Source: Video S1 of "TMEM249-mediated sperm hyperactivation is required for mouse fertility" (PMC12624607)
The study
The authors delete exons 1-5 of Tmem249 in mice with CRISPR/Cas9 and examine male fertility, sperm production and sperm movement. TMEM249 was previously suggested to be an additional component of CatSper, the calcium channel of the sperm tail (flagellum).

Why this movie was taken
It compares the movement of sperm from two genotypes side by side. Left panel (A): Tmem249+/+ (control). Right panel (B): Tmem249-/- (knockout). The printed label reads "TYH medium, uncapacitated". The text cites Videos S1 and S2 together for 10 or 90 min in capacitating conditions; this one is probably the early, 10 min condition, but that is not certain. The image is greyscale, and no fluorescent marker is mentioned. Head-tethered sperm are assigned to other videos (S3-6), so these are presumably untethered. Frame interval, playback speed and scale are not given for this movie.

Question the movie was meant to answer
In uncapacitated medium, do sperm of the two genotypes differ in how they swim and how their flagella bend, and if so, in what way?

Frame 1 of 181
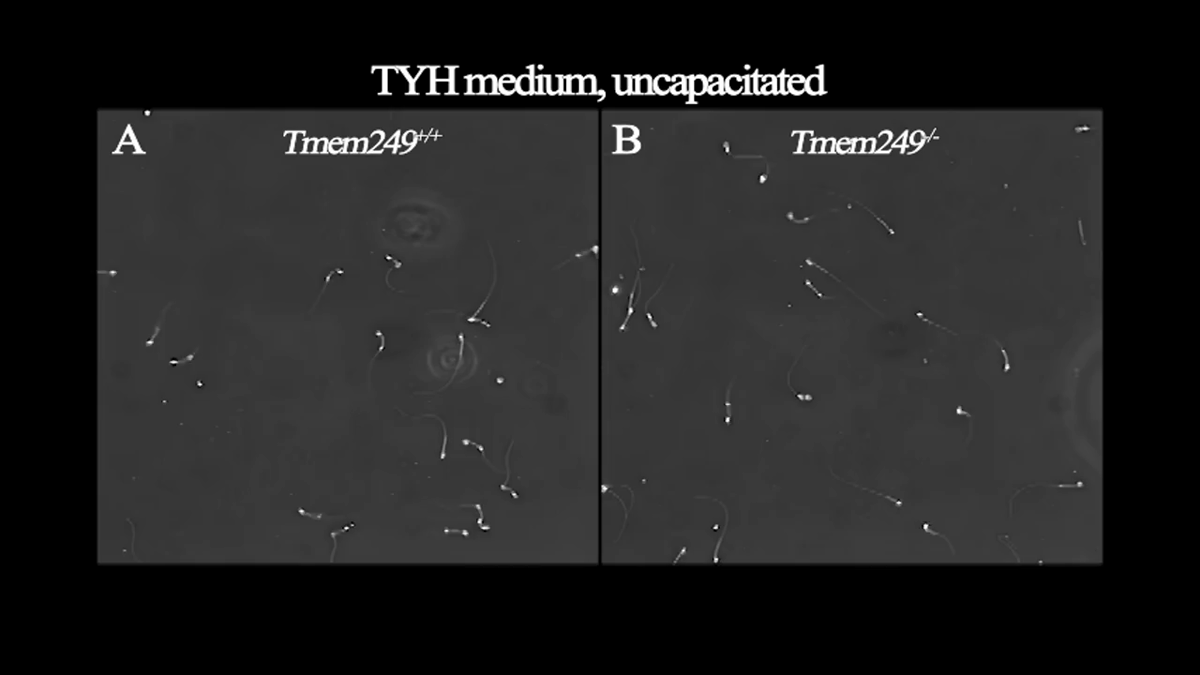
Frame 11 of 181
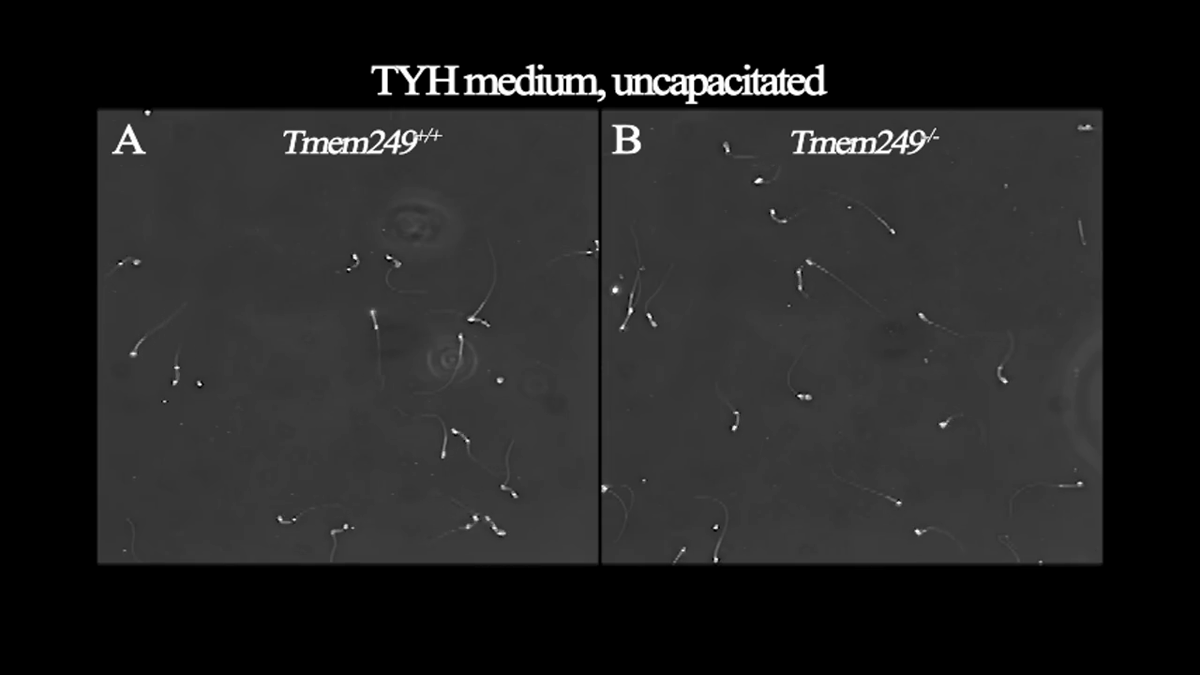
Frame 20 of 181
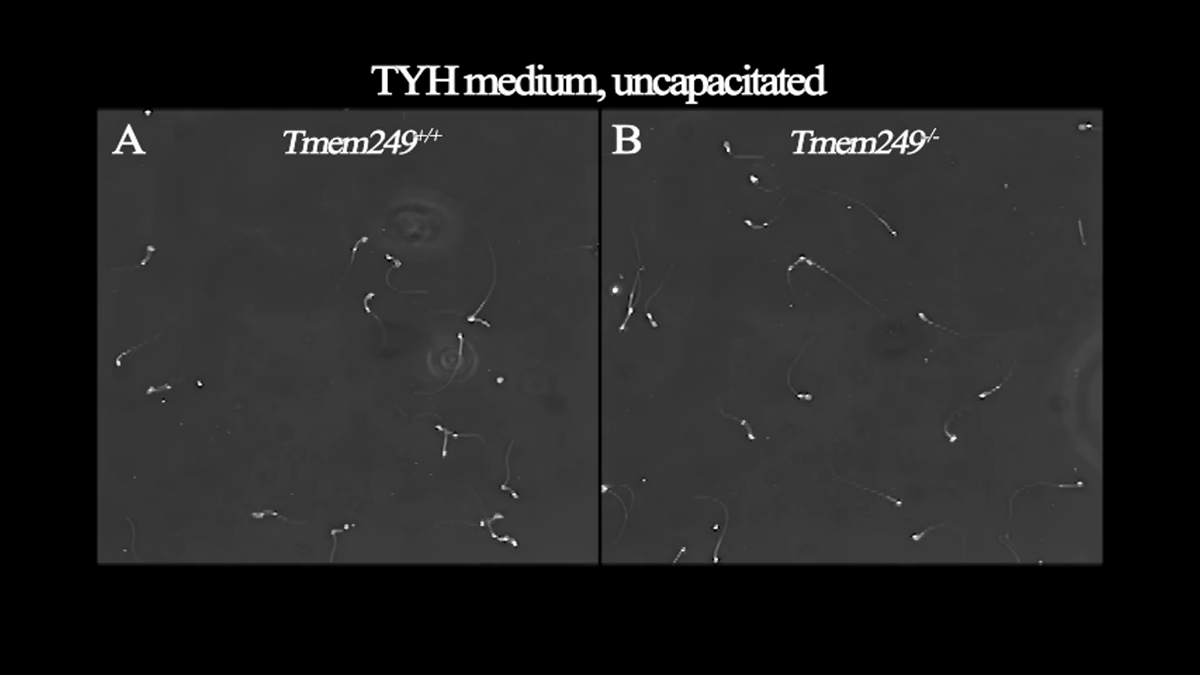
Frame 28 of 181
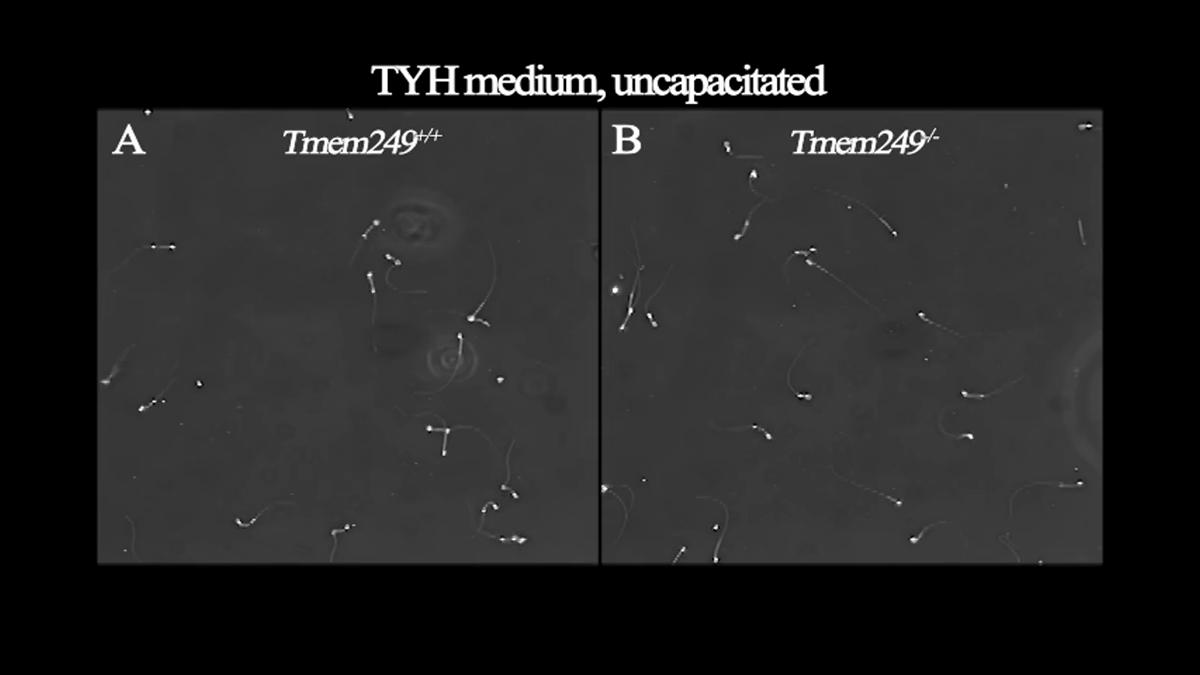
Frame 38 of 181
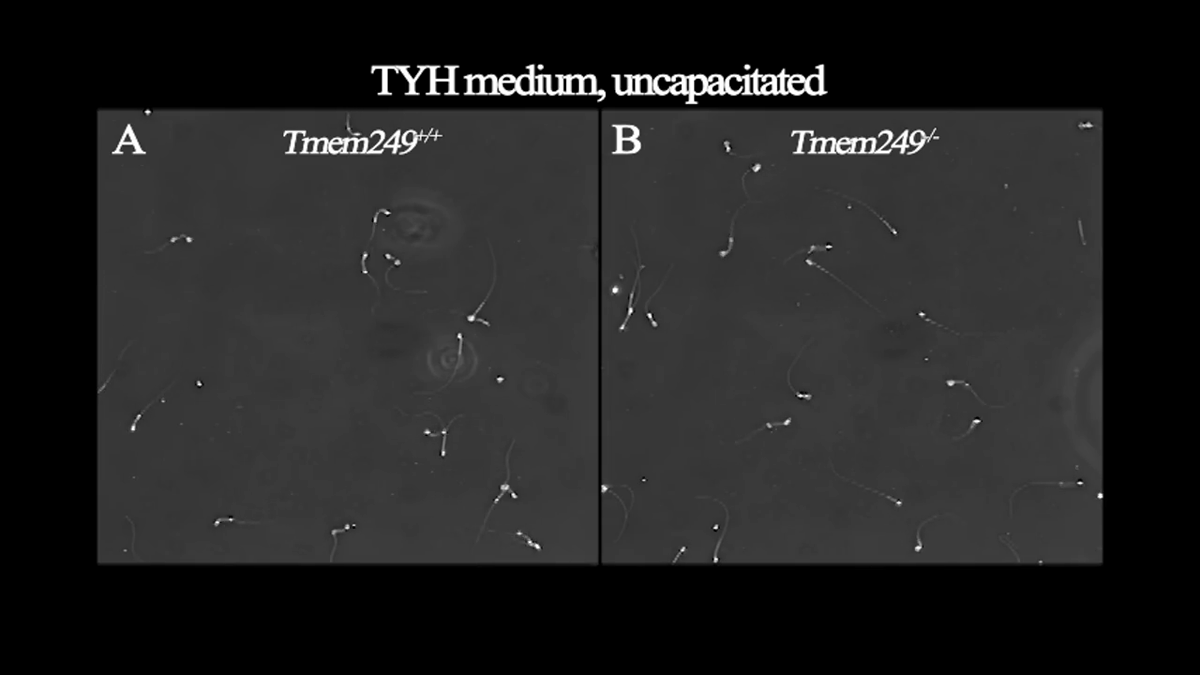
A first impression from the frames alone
A nearly straight control path is an S: its turn reverses after its hooks change side. Read roughly from successive head positions, this cell curves clockwise by some tens of degrees up to about frame 83, then curves back anticlockwise until it leaves. Its hooks in frames 73–85 fall mainly on the left of its heading, and those in frames 98–103 on the right. In both phases the hooks lie on the outside of the curve, the same relation the notes found in the wide-arcing knockout. This suggests controls share the one-sided beat but occasionally switch its side, with runs lasting many frames rather than one beat. A straightness ratio would hide this. That the switch is a half-roll is inference.

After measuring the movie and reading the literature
Control sperm bend one way, then the other
One normal mouse sperm bends to one side for a few tail beats and then to the other in nine alternating runs, while 4 of 6 knockout sperm in the same movie keep at least 80% of their bends on one side; this fits the known effect of sperm rolling over, or failing to, though rolling itself cannot be seen here.

A mouse sperm whose tail bends harder to one side should swim in a circle. It can still go straight if it rolls over now and then, so that its bias points left, then right. The question was whether one control sperm does this and whether the switch steers its path.

The steering part did not hold up. Of eight runs that can be judged, the path turns away from the hooks in two and toward them in six. Over three longer stretches the predicted sign appears, but I chose those stretches from the path itself. Across 14 controls the relation has no constant sign. My first draft miscounted the runs as three and five.

The side switching is real. I tracked the cell until it left through the top edge and measured its midpiece bend in every frame. The hooks fall in nine alternating runs of a few beats, plain in the raw frames. The reader saw the last two correctly but missed that switching goes on throughout, about every 12 frames. Left and right balance.

A slow frame rate could fake slow switching. But within runs the midpiece straightens and hooks again to the same side: twenty straight frames are flanked this way, against at most two in a strobed symmetric beat.

As a group, 12 of 14 controls are near balanced and 4 of 6 knockouts one-sided (medians 0.56 and 0.85, p=0.004, one field each). Long runs are not general: only 2 of 14 controls cluster significantly, and the target's p of 0.025 is uncorrected. The capacitated movie did not reproduce the genotype difference, though it was crowded. Three tethered movies are too short to test it and were not measured.

The best explanation is intermittent rolling. That is inferred: the face of the head cannot be seen, and head brightness follows the beat rather than the slow switch. A bias that switches without rolling is not excluded.

The source paper plots the outcome, circling knockouts against non-circling controls, and never mentions rolling or hook side; its other figures show no motility. The mechanism is published. Babcock and colleagues showed in mouse sperm that rolling lets an asymmetric beat give a linear path, that non-rolling cells circle, and that a sparse roller reverses its curve after several beats. For this gene, the CATSPERtheta preprint likens the null's circling to CatSper-deficient sperm that cannot roll.

The switch is real, the steering unproven, and the explanation already known.

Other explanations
1. True in-plane switching of beat bias without rolling (about 9%). Not separable here; tethered movies are too short. Literature favours rolling.
2. Strobe effect of the frame rate (about 7%). Simulated symmetric sinusoids giving 7-12 runs contain 0-2 straight frames flanked by same-side hooks; the real cell has 20. Complex aliasing is not excluded.
3. Chance ordering of left and right beats (about 3% that no structured switching exists). Shuffle p=0.025 in a pre-selected cell, uncorrected; 12 of 14 controls do not cluster. Random ordering beat by beat would still need side changes.
4. Tracking, codec or cell-crossing artefact (<1%). Runs are visible in raw frames; frame-difference spikes come only about every 50 frames and do not match the switches.

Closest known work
Nearest: PMC4354980 (opened), Babcock et al. 2014, free-swimming mouse sperm. Same: rolling between right- and left-cheek orientation lets an asymmetric beat give a linear mean path; non-rolling sperm circle, direction set by orientation in >50 cells; sparse rolling after several beats reverses curvature (Fig. 4F). Differs: no mutant; head orientation resolved. Left as new: only side-switch numbers for one control field beside one Tmem249 knockout field.
PMC10055175 (opened by keyword), same gene (CATSPERtheta): null sperm circle after 10 min, 'a typical pattern observed for CatSper-deficient sperm that cannot roll along the axis'; wild type relatively straight. No signed hook series in the passages read.
PMC5362262 (opened by keyword), CatSperz: Catsper1-null rolling defect cited to Miki & Clapham 2013; CatSperz-null sperm still rotate.
PMC11809349, PMC8387022 (abstracts only): rotation makes an asymmetric beat progressive.

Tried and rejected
Hooks outside the curve run by run: rejected (2 of 8; fine-scale correlation near 0). Lagged correlation of -0.82 at -7 frames: about a quarter of the slow cycle, probably lateral shift of the tracked midpiece; not taken as steering. Head brightness as a roll marker: peaks at the beat, not the switch. Raw-frame runs test (z=-5.1): rejected because neighbouring frames share a beat; replaced by one hook per beat. Video S2 bend measure: too crowded to weigh. Tethered S3-5 as a test of in-plane switching: too short, not measured. Exact timing by matching Fig. S4E: positions did not match cleanly, abandoned. A check failed on a print error, rerun as a check.

